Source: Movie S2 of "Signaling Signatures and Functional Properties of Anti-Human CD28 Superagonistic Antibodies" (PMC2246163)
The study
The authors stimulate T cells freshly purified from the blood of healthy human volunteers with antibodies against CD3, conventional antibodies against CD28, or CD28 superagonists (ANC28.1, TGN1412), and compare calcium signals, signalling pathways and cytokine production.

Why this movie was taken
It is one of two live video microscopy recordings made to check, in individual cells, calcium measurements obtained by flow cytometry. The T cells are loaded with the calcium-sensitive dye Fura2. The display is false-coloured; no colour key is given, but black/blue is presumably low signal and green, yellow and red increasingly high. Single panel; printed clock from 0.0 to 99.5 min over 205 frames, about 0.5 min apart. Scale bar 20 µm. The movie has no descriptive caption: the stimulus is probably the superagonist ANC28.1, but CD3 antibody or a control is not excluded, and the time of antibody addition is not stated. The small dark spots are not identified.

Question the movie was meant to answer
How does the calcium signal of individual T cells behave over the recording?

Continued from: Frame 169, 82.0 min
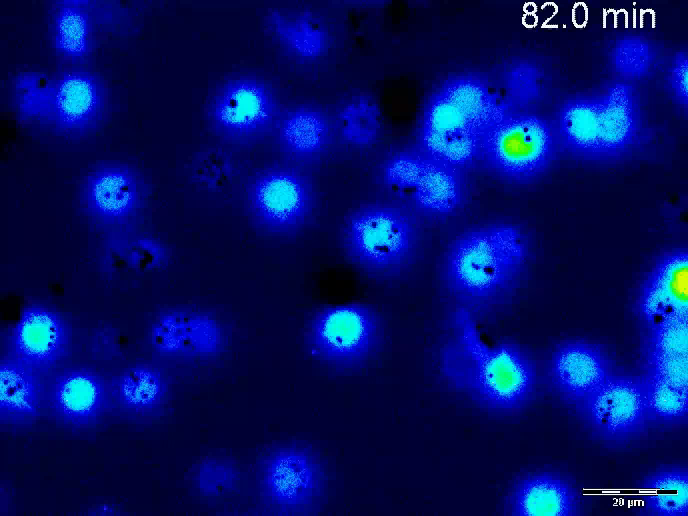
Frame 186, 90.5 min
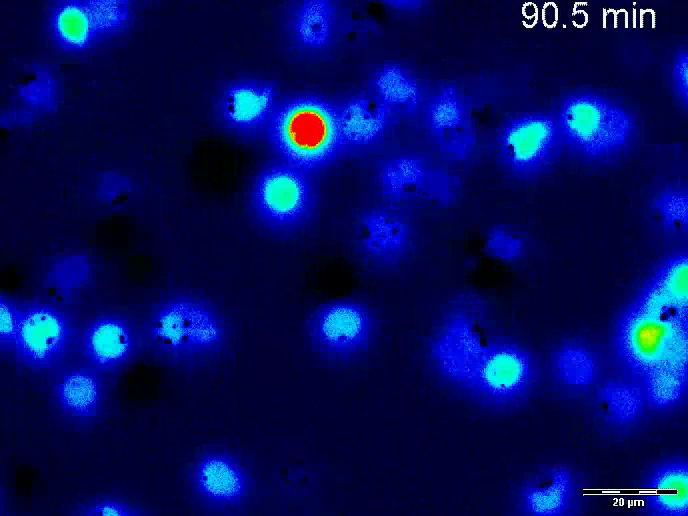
The T cells are still cycling independently at 90 min, and one switches from a moderate signal to a prolonged maximum. This cell, above centre and left of the midline, steps up within half a minute at 82.5 min, holds a fairly high signal for about 3 min, then rises from 86.0 to the top of the scale by 86.5 and is still there at 90.5, round throughout the high phase. Sustained Orai1 entry outpacing the pumps is likely; the saturated display could hide oscillations, and early calcium overload is not excluded. A cell near the right edge also climbs, slowly and without clear pulses, from about 85 min into the upper half of the scale by 90. A cell near the lower edge builds over several minutes, jumps to the top of the scale at 85.5-86.0 and is down to moderate by 89.0, so a strong rise does not commit a cell to a plateau.

The speckled cell is low at 83.5, 86.0 and 90.5 with rises between, so its faster, irregular rhythm continues. At upper right, one cell nearly vanishes at 85.0-86.0, peaks at 89.0, then looks more angular as its calcium falls.

Two spotted cells at left become patches darker than background, supporting the quiet-cell reading, though the central dark patch never lights up here and may be something else.

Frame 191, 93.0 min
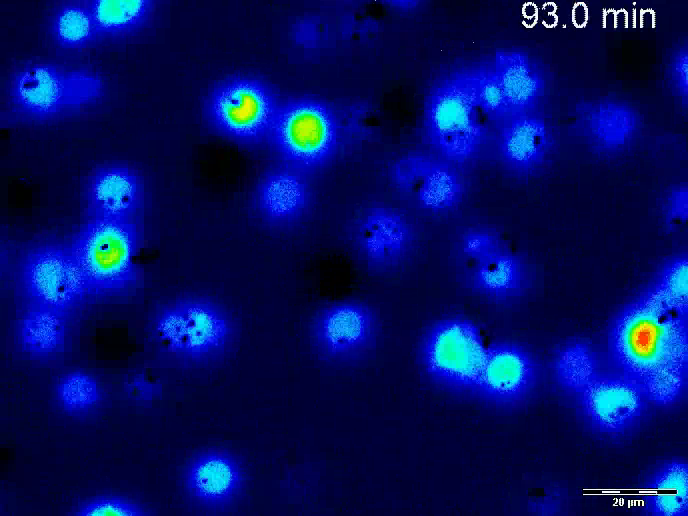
The T cells keep cycling independently past 90 min, and the prolonged maximum above centre proves reversible. That cell stays at the top of the scale until 92.0 min, then falls in two steps to a moderately high signal by 93.0, still round. This argues against irreversible calcium overload; probably Orai1 entry is declining and the pumps are catching up. Its left neighbour climbs as it falls, but that rise began while the plateau held, so it was not triggered by the drop. The cell below briefly stretches at 92.5 as its calcium falls, fitting a stop signal there. The slowly climbing cell near the right edge, meanwhile, gets close to the top of the scale by 93.0, so a second sustained high begins as the first ends.

At left, a below-background patch becomes a high, round cell within half a minute by 93.0, just after the cell above it starts to brighten. The reverse also occurs: a raised cell below them fades by 91.0 and leaves a dark patch by 93.0. Both directions support resting calcium behind these patches. The speckled cell spikes only at 91.5, near the sampling limit.

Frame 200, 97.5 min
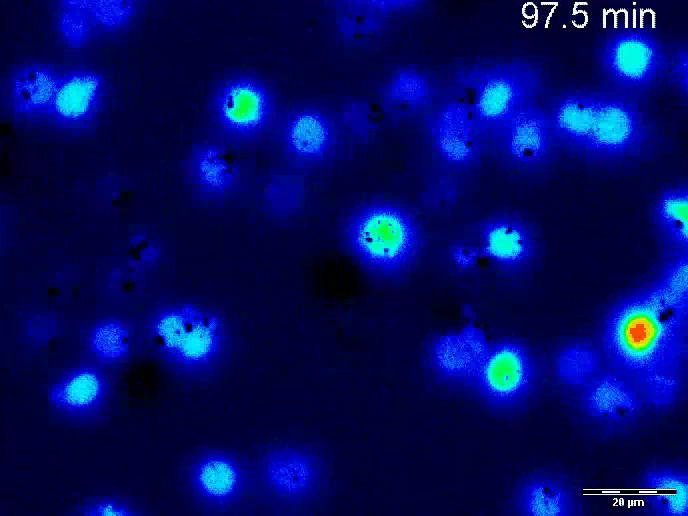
The T cells keep cycling independently almost to the end of the recording, and the clearest case is a quiet cell in the upper right corner. It is darker than background until 94.0 min, high by 94.5, at the top of the scale at 97.0 and well down by 97.5. That supports low resting calcium behind these patches, although the central one still never lights up. Probably, store release opens such a spike, and the pumps clear it as Orai1 entry closes.

The former plateau cell above centre falls to a low signal by 95.0 and stays there, while its left neighbour falls too but is high again by 97.0. The speckled cell, near background at 94.0, climbs over about 2.5 min to a high signal, a slower rise than its brief 91.5 spike.

The cell at right, in contrast, holds near the top of the scale throughout. Sustained Orai1 entry, overload or saturation-hidden oscillations could all explain that.

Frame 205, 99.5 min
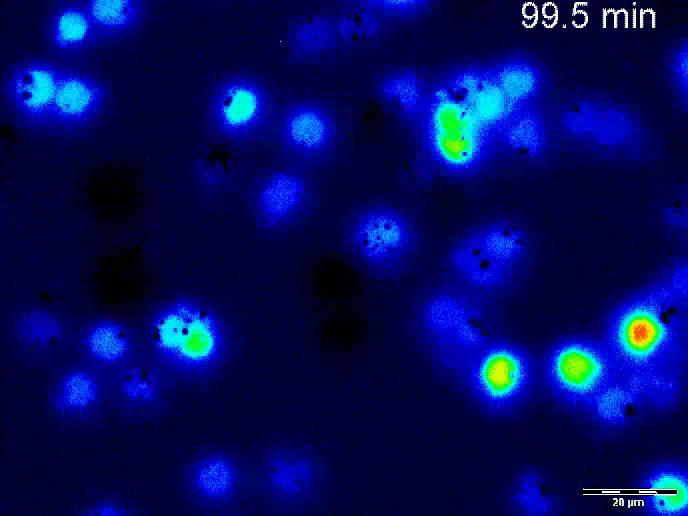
The T cells are still signalling independently when the recording ends, though fewer are high at any moment than earlier: about four cells or touching groups are in the upper half of the scale over the last 10 min, against about thirteen at 10-20 min. Signalling may be adapting, or dye may be leaking. A cell just above the speckled one rises from near background to high within half a minute, by 98.0 min, and is almost lost by 99.0. Two others above it are also high at 98.0, but the upper right corner cell is falling then, so this is not a common pulse. Probably, ER release and brief Orai1 entry produce such short spikes before the pumps clear the calcium.

In the upper-right group, one cell peaks at 99.0 and its touching neighbour at 99.5; signal transfer is possible, though offset cycles suffice. The speckled cell drops to near background by 99.0 and partly recovers, still irregular. The sustained cell at right stays near the top of the scale.

At left, a dark patch becomes a dim spotted cell, but the central one never lights up. Across 99.5 min, most active cells show irregular transients and a few show plateaus, which averaging would blur. Without a control or known addition time, this cannot be credited to superagonist.

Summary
Resting T cells hold cytosolic calcium low. Receptor signalling through PLCγ1 and IP3 empties the ER, STIM1 then opens Orai1, and entry sustains NFAT signalling until SERCA and PMCA pumps clear the calcium. Fura2 reports only the calcium here, so the channels and pumps are inferred.

The population was uneven at 0.0 min and already pulsing. Over the first 6 min the cells or touching groups clearly above background rose from about 14 to about 24, then stayed near 23-26. Some had probably settled or arrived, but others lit up where patches darker than background had lain, so quiet cells switched on. Signalling was strongest at 10-20 min, with about 13 cells or groups in the upper half of the scale, and declined to about 4 in the last 10 min, although single cells still reached the top at 81 and 97. Most active cells fired irregular, unsynchronised transients, typically 2-6 min apart. A few held long highs: one from 13.0 to 24.5 and again at 28.0-29.0, one from 14.0 to 21.5 that then faded for good, one from 86.5 to 92.0, and one at right still near maximum at 99.5.

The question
The movie answers the question partly. Individual T cells show repeated, irregular calcium transients rather than one shared rise and plateau, and across 27 followed sites the pulses correlate no better than chance. Frames at 6.0-8.0 show repeated spikes, 57.0-59.5 show one cell almost vanish and fire twice, and 60.0-64.5 show a near-complete transient. A population average would show only an early build-up and a slow decline.

The paper's companion recording looks different: most of its cells stay low for over half an hour, then about four fifths of the cell area turns high between 37 and 39 min. No such common jump occurs here. What was added there is not known to me, so it is a contrast in pattern, not a control. The movie cannot say whether superagonist caused these pulses: the stimulus is uncertain, its addition time is unstated, and previously activated human T cells also fire spontaneously without antigen (PMC5747518). Half-minute sampling can miss fast spikes, the saturated scale can hide oscillations, and no calibration gives calcium concentrations.

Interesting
First, patches darker than background repeatedly became cells and the reverse: the lone cell below centre went dark at 37.0-39.5 and reached the top of the scale by 42.5. Most are probably low-calcium cells (fairly sure), though the central patch never lit up. Brightfield, raw 340/380 nm images and terminal ionomycin would test this.

Second, fewer cells were high as time passed while the number above background held. Adaptation of receptor signalling or emptier stores could explain this, but so could dye leakage (moderate confidence in the trend, low in the cause). A late second stimulus and ionomycin would separate them.

Third, touching cells often appeared to alternate, but the upper-left pair and the pair at right show no correlation beyond chance at delays up to 2 min. Of nine pairs tested, only the two cells just above the speckled one rise together slightly more than chance, which overlapping glow could cause. I therefore favour independent cycles; faster imaging with apyrase or gap-junction blockade would settle it.

Fourth, shape tracked calcium inconsistently: one cell rounded as calcium climbed at 68.5-71.0, while others were pointed or elongated at their peaks (60.0, 75.0). In migrating human T cells, sustained rises slow movement but brief peaks do not (PMC5747518), which may explain the mixture (low confidence). Membrane imaging with Orai1 inhibition or BAPTA would test it.

